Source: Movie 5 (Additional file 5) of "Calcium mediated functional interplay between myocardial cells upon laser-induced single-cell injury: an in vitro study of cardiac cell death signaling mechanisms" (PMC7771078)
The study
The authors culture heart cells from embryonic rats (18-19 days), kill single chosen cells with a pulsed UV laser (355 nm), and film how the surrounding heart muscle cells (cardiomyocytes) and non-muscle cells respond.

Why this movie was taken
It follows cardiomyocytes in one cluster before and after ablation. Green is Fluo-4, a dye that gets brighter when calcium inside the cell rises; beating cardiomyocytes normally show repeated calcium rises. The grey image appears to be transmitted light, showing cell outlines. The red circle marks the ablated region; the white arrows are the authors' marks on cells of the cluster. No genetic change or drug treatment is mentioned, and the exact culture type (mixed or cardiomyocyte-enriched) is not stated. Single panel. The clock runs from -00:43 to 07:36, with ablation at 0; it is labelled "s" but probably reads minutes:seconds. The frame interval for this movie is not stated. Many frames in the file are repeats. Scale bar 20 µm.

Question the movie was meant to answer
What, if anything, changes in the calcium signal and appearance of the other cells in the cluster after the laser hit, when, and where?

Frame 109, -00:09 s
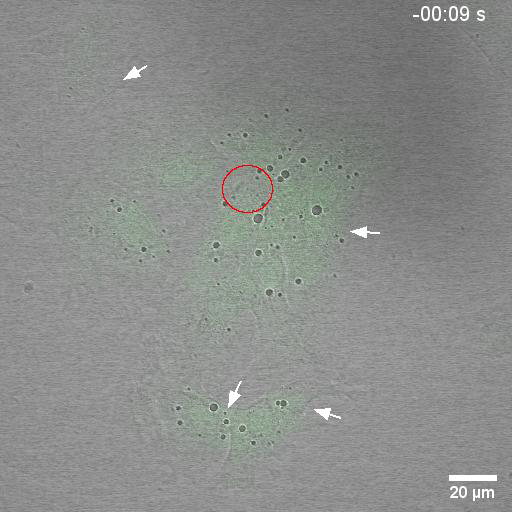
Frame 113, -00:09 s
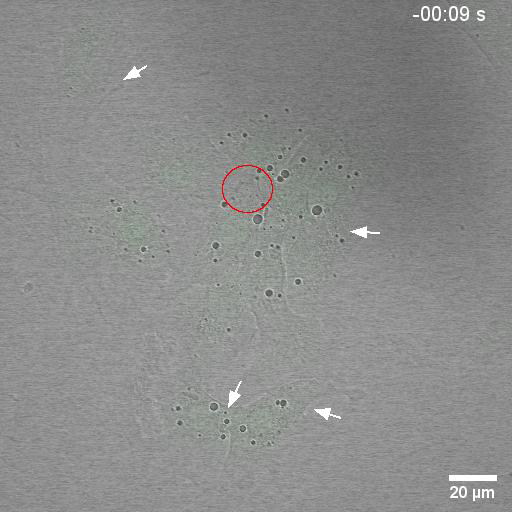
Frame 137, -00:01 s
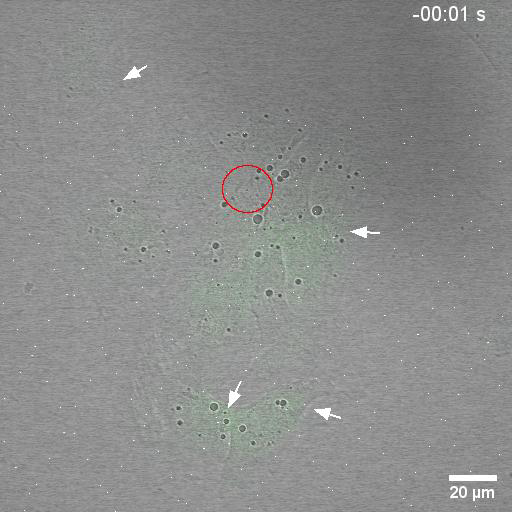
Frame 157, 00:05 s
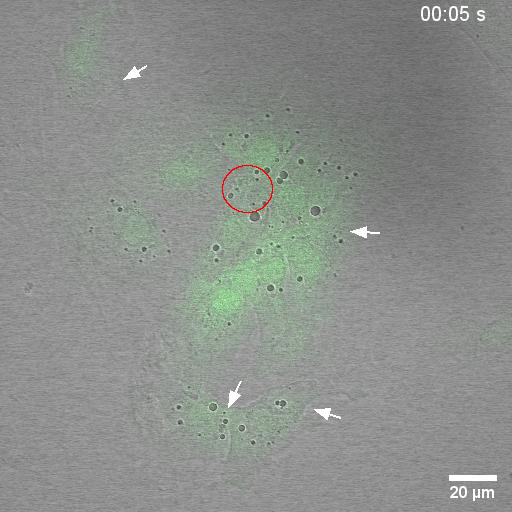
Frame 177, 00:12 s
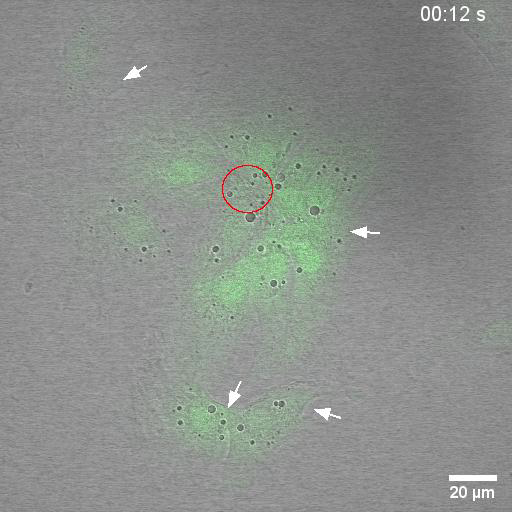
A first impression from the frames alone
Two-speed response: a shared calcium hold, then a slower and larger rise spreading from the wound. After the hit every cell that shared the beats stays near its beat-peak Fluo-4 level and does not relax. A larger rise then starts just below the target (by 00:02), runs along the lower cells (00:03-00:05) and reaches the far pair from 00:06-00:08. The hold has no visible delay over about 100 µm, so it cannot be the same process as a front moving at 20-30 µm/s. Inference: the leaky target clamps its partners depolarised through gap junctions, and ions or a messenger follow. The hold could also be one prolonged beat triggered by the laser, with calcium clearance failing.

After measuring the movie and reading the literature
Killing one heart cell freezes its partners mid-beat
In one filmed cluster, killing a heart muscle cell with a laser made the cells that beat with it, up to 100 µm away, rise within about a second to the calcium level of a normal beat and stay there, and a separate, slower and larger calcium rise reached most of them seconds later.

Heart muscle cells that beat together share current through gap junctions. The question is whether killing one sends its neighbours a single slow calcium wave, as the source paper says, or two signals. The tests that would settle the cause, voltage recording and blockers, are not in these files; what follows establishes timing.

In Movie 5 two events are separable. Before the laser, muscle cells rise and relax within a second or so; only 1 of 145 image blocks ever stayed high for three frames running. After the hit, 117 of 145 did not relax over the first four frames, though 28 dipped. The far pair, about 100 µm away, sits between 0.92 and 1.03 of a normal beat for five frames. A second, larger rise then reaches 141 of 145 blocks, at different times: about 4 s in the lower cells, 8 and 12.7 s in the far pair. It does not follow straight-line distance, so the first reader's 20-30 µm/s is wrong for muscle cells. That speed fits three non-beating bystanders, none of which shows a hold.

It is not stray light: laser speckle lasts about 1.2 s, the holds outlast it, and bystanders stay flat meanwhile.

Movie 4, sampled four times faster, is the best test of speed. All 29 blocks of one neighbour and all 12 of another jump while the target's own calcium front is barely leaving the laser spot; 0 of 33 blocks of an unconnected cell do. The first neighbour rests on a flat shelf, then doubles. Diffusing calcium cannot arrive ahead of its own front, so something faster carries the first step; current is the simplest candidate. Non-muscle cells in Movie 2 show only a graded front, from 0.6 s nearby to 9 s far out.

Against my reading: Movie 4 cells hardly beat beforehand, so the beat-level hold itself rests on one cluster; the second neighbour shows no large later rise; Movie 1 steps everywhere at once, but its whole image dims and brightens, so I discount it. A spontaneous beat was due, so the laser may not have started the upstroke. Failed calcium clearance or fused rapid firing could mimic sustained depolarisation.

The paper's Fig 3b plots a shared step with a kink and Fig 7a shows early brightening; neither is discussed. Its Figs 5 and 6 show only the non-muscle front. Injury current and junctional spread of hypercontracture are known. What remains new is the two-step order around a single dying heart cell.

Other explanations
1. One beat with failed calcium clearance: needs clearance to fail at once in cells 100 µm away; not excluded without voltage; 20-25%.
2. Fused rapid firing: not excluded in Movie 5 at about 1 Hz. Movie 4 shows no ripple on the shelf over only three frames (CV 0.4% in cell 3, 0.8% in cell 4, against 4-5% before), still too slow to see fast firing; 15%. Also electrical.
3. A single calcium front (sequential diffusion): speaks against it that Movie 4 cells 3 and 4 step before the front has crossed the ablated cell. Fine for phase 2; under 5% as the whole story.
4. Optical artefact: under 3% for Movie 5 (speckle lasts 1.2 s, holds outlast it by seconds; outlying cells and transmitted level unchanged). About 5% for the Movie 4 step (cell 5 unchanged, shelf persists). Serious for Movie 1: static blocks fall from 79 to 39, then rise to about 140, and dark ground goes from 8 to 22.
5. Paracrine messenger for phase 1: the front in non-myocytes is about 20 µm/s, too slow; under 5%. May add to phase 2.
6. Mechanical pull from the contracting target: could trigger neighbours fast; not tested; about 5%.

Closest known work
Nearest, opened: PMC7771078 (source). Same recordings, loss of beats, slow phase, even the unremarked step in Figs 3b and 7a. Left as new: reading the fast beat-level hold as a separate event that precedes the diffusing front.

PMC12325465 (review, opened at the gap-junction passages): summarises Garcia-Dorado 1997 and Ruiz-Meana 1999, hypercontracture passing between paired cardiomyocytes by sodium through gap junctions. Same: injury spreads through junctions and raises calcium (candidate for phase 2). Different: no immediate hold across a cluster in the passages read. Primary papers not opened.

PMC10673841 (opened in part): deforming one neuron causes depolarisation and long calcium plateaus spreading through gap junctions. Same logic; different cells and stimulus.

PMC7758443 and PMC11870084 (abstracts only): model of coupled-myocyte calcium waves; optogenetic space-constant measurement. Related, not the same test.

Injury current and healing-over are established knowledge.

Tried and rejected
- Frame 1, far brighter than all later frames: excluded as a file or display artefact.
- Movie 1 as quantitative support: all distance bands to 240 µm step in the same kept frame, but static and dark areas change too; demoted.
- Beat-timing fit to decide whether the laser triggered the upstroke: interval spread too wide.
- A 20-30 µm/s front for the second rise in myocytes: not supported.
- Movie 4 as a repeat of "held at beat peak": not possible, since those cells barely beat beforehand.
- Literature searches for a two-phase response in cardiomyocytes: none found; only open-access titles and abstracts were searched.

